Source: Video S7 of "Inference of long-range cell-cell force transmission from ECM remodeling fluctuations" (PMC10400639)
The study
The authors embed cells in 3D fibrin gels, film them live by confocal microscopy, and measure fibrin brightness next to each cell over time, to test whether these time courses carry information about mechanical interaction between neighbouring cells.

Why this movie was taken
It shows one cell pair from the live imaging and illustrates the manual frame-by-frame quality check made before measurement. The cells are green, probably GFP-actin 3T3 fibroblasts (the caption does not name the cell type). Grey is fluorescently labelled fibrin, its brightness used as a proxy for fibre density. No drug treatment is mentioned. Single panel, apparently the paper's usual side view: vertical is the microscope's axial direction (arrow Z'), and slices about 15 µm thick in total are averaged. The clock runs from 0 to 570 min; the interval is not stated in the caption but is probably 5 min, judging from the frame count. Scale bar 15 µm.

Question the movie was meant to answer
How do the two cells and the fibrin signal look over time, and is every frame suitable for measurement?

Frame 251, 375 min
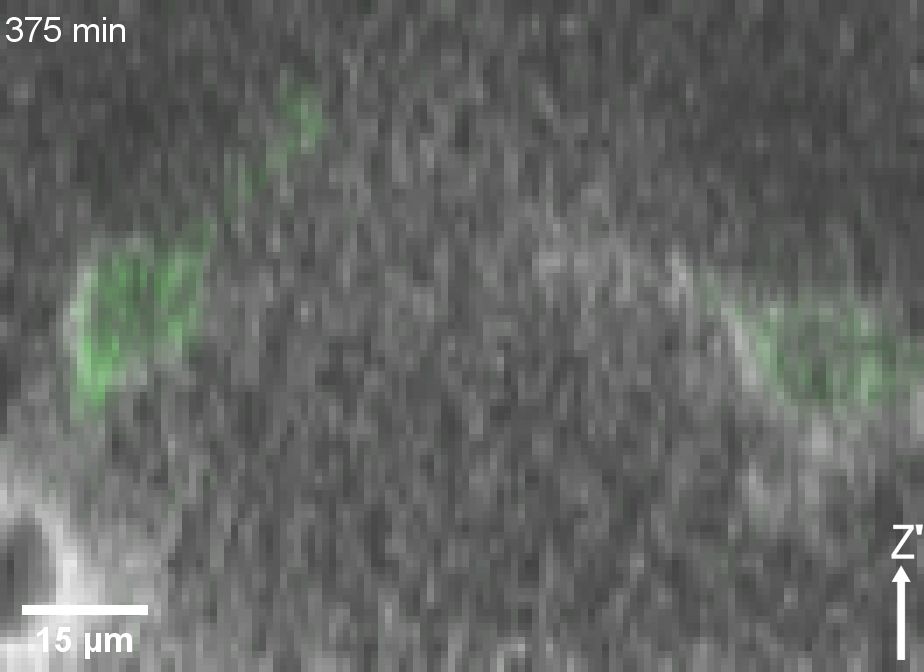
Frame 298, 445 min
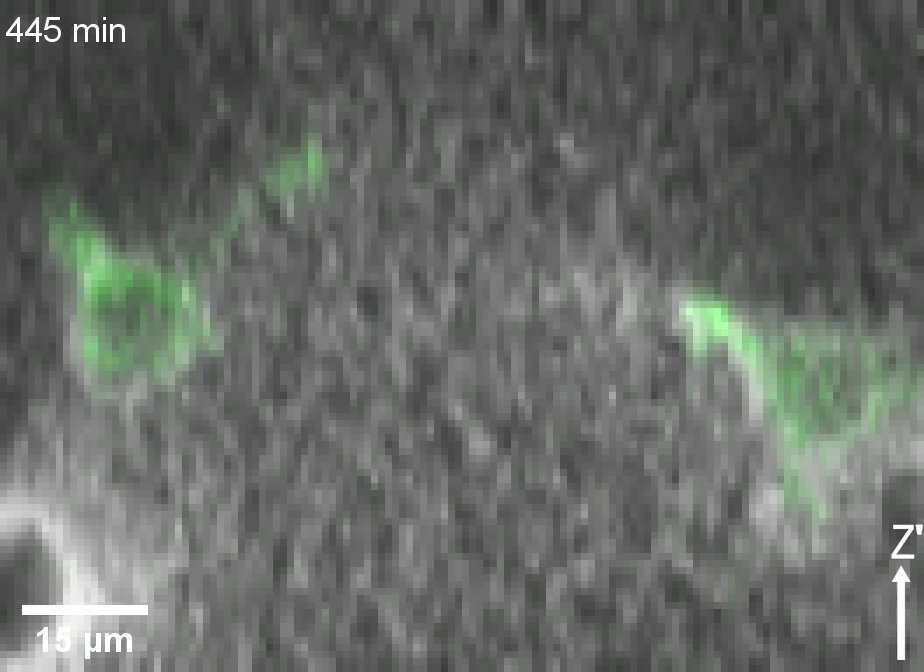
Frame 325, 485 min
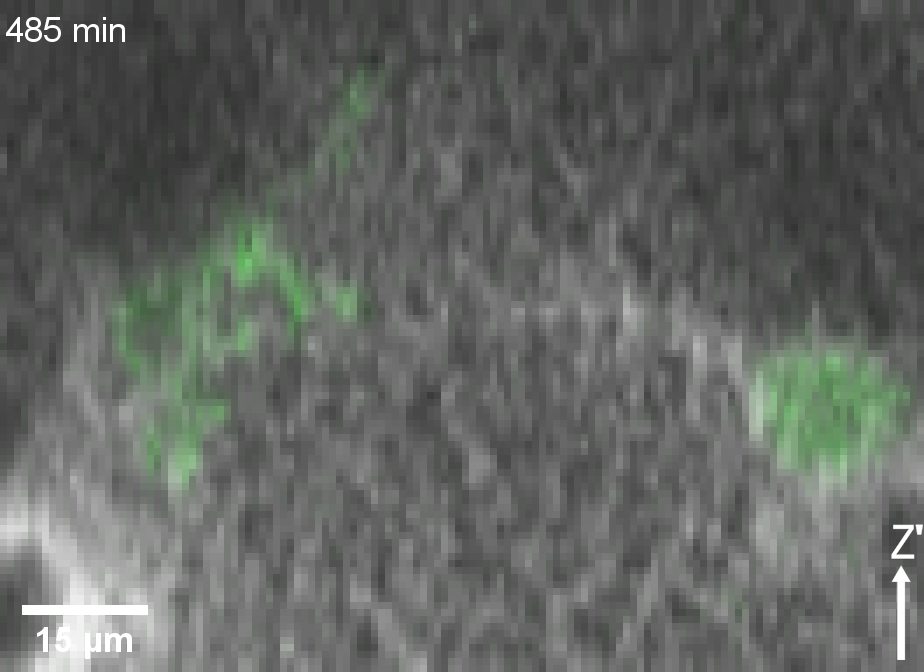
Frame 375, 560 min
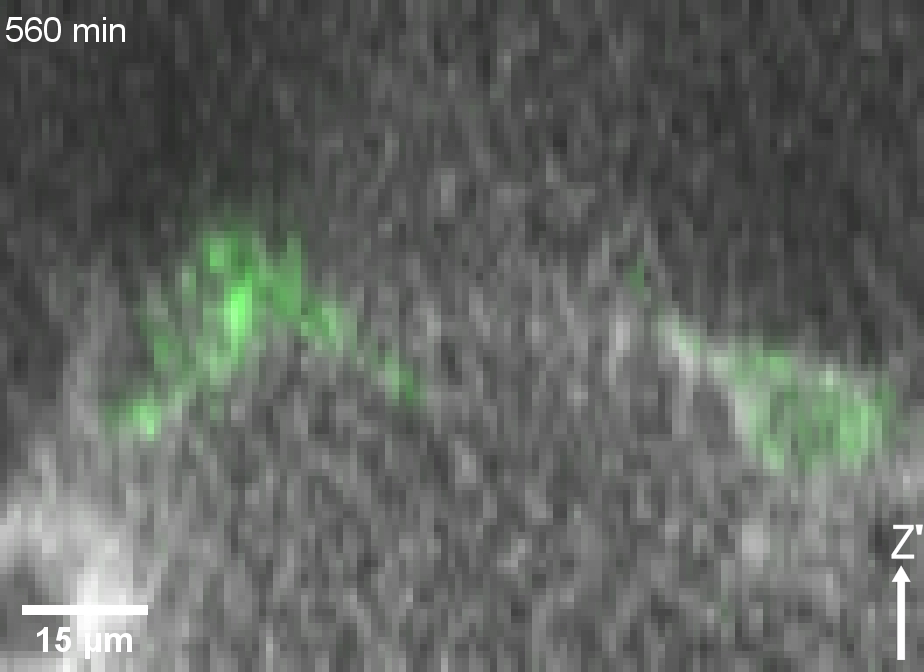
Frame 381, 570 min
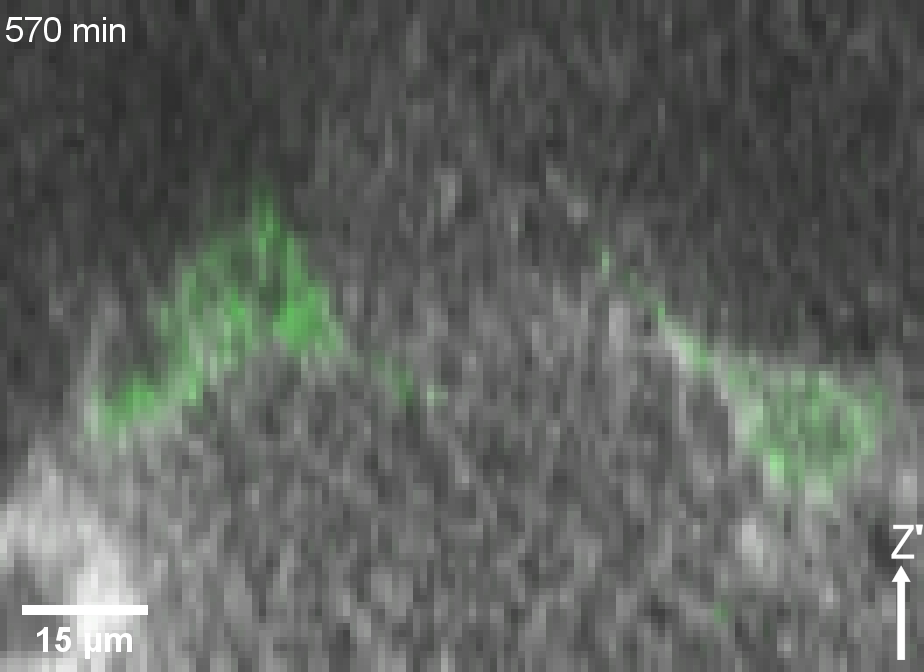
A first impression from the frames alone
The strand outlasts the cell's actin, survives a rounding episode, and hosts later protrusions. Seen: a curved fibrin strand leaves the right cell toward its partner. It stays visible while actin retreats to its base (about 325-375 min) and when the cell is round with no visible process (about 480-505 min). Actin later re-extends along it (385-445 and 535-570 min). Established: fibrin can be densified irreversibly by cell traction, and aligned fibres guide protrusions. Inference: the cell may write a track into the matrix and be steered by it later, so fibrin beside the cell would record past as well as present pulling. That would matter for a method that reads current interaction from fibrin fluctuations.

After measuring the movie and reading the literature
Fibrin strand outlasts the protrusion beside it
In one fibroblast, a dense fibrin strand stayed bright for about four hours after visible actin had left its outer part, including while the cell rounded up and probably divided, but later cell arms followed only its base, so steering by the strand is not shown.

The tests that would settle this are missing: no drug, lysis, cut, membrane label or nuclear label. What follows is one strand of one cell.

Does a fibrin strand depend on the protrusion that made it? The right cell extends actin into a strand facing its partner from about 245 min. Images are 5 min apart. After actin withdraws at about 325 min, the outer 9.5 um shows no actin ridge in 4 of 4 later epochs, yet fibrin contrast is 0.18-0.25, against 0.26 with actin and 0.09 before the strand existed. The strand therefore outlasts visible actin there for about 240 min, with some relaxation.

Several measurements limit this. GFP dims in both cells at 325-375 min, although strand actin relative to the body still falls ninefold. Actin stays at the base then. A weak actin excess remains on the middle stretch, and the base was already bright before the strand formed. The cleanest epoch is the rounding at 480-525 min, with bright GFP, no actin at the base and fibrin still raised.

That rounding is probably a division. The nuclear hollow fills, GFP doubles, and a band, a waist and an interface follow at 505-525 min; S3 shows a similar sequence. The second daughter would sit at the crop edge.

Later protrusions follow the strand's base in 2 of 2 epochs and its full length in 0 of 2. The last one departs 3-6.5 um above it. A polarised cell corner would explain that without guidance.

Residual densification is the best explanation, at about 50%. The cell's lower strand loses very roughly half its excess when actin leaves and brightens on return. In S6, 1 of 4 other movies, fibrin beside one cell stays at 1.62-1.76 while actin varies from 5.6 to 37.4, though actin never disappears. No horizontal recoil was found, which fits residue but equally fits tension still held by the cell body. A faint process is possible: 3T3 cells in fibrin are reported to keep thin pulling protrusions in division.

The source paper, as far as read, does not report this; Figs 3 and 7 plot density without comparing it to protrusions. Its Methods exclude dividing cells within about 6 h of imaging; this event is at 8.5 h. The nearest opened paper already shows irreversible fibrin densification by cell force, and another shows lasting collagen bundles. What is left is an untreated example persisting through a probable division. Memory and steering are untested.

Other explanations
1. Strand held by continuing tension from the cell body or partner (0.27). For: the rounded cell still touches it; bands between pairs are thought to be tensed; no recoil. Against: persists through loss of process and rounding. Not separable here.
2. Hidden thin process (0.2). For: weak actin excess on the middle stretch, 0.42+-0.18 and 0.64+-0.17; 3T3 cells in fibrin are reported to divide while keeping thin protrusions contractile at the tip (described in PMC7887597); thin processes remain on the rounded S3 cell. Against: outer stretch shows none in 4 of 4 epochs, and the base shows none at 480-525 min (0.10+-0.22).
3. Display, illumination or bleed-through artefact (0.03). Against: normalised to gel; null ridge low; grey stays where green has gone.
4. GFP dimming mistaken for withdrawal at 325-375 min: partly true (both cells dim), insufficient for the outer strand (ratio falls ninefold).
5. Rounding is not mitotic (0.15): no nuclear label, second daughter at crop edge. Against: lost nuclear hollow, twofold GFP rise, waist, interface, similar sequence in S3.
6. Strand guides regrowth (0.15). For: base followed in 2 of 2 epochs. Against: whole strand followed in 0 of 2; the long late process leaves it by 3-6.5 um; one polarised cell corner would do the same without guidance.

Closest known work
Nearest opened: PMC6472805. Cell forces densify fibrin and collagen irreversibly, shown by removing force through lysis. Same: fibrin residue after force. Differs: endothelial cells in fibrin and cancer cells in collagen, experimental force removal. Left as new: one natural, untreated example around a fibroblast, lasting through probable division, without proof of plasticity.
PMC5635002 (opened): collagen bundles between cell pairs persist after cytochalasin D, more so with longer maturation. Same: history-dependent bundle. Differs: collagen, drug.
PMC7887597 (opened): mitotic elongation in collagen; describes a study of 3T3 fibroblasts in fibrin that divide keeping thin contractile protrusions. That original was not found, and may already contain the rounding part.
PMC4872764, PMC7614879, PMC8115695 (abstracts only): division axis follows shape in 3D; retraction fibres as memory of shape; plastic collagen in branch growth.

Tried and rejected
Rejected: strand as noise; dimming as the full cause of actin loss; repeated frames as independent data; regrowth along the whole strand. Looked for and not found: horizontal recoil. First displacement script failed, rerun in a check. A check output was cut off; the missing epochs were rerun in a check. Narrowed after recheck: absence of actin now claimed for the outer stretch only.

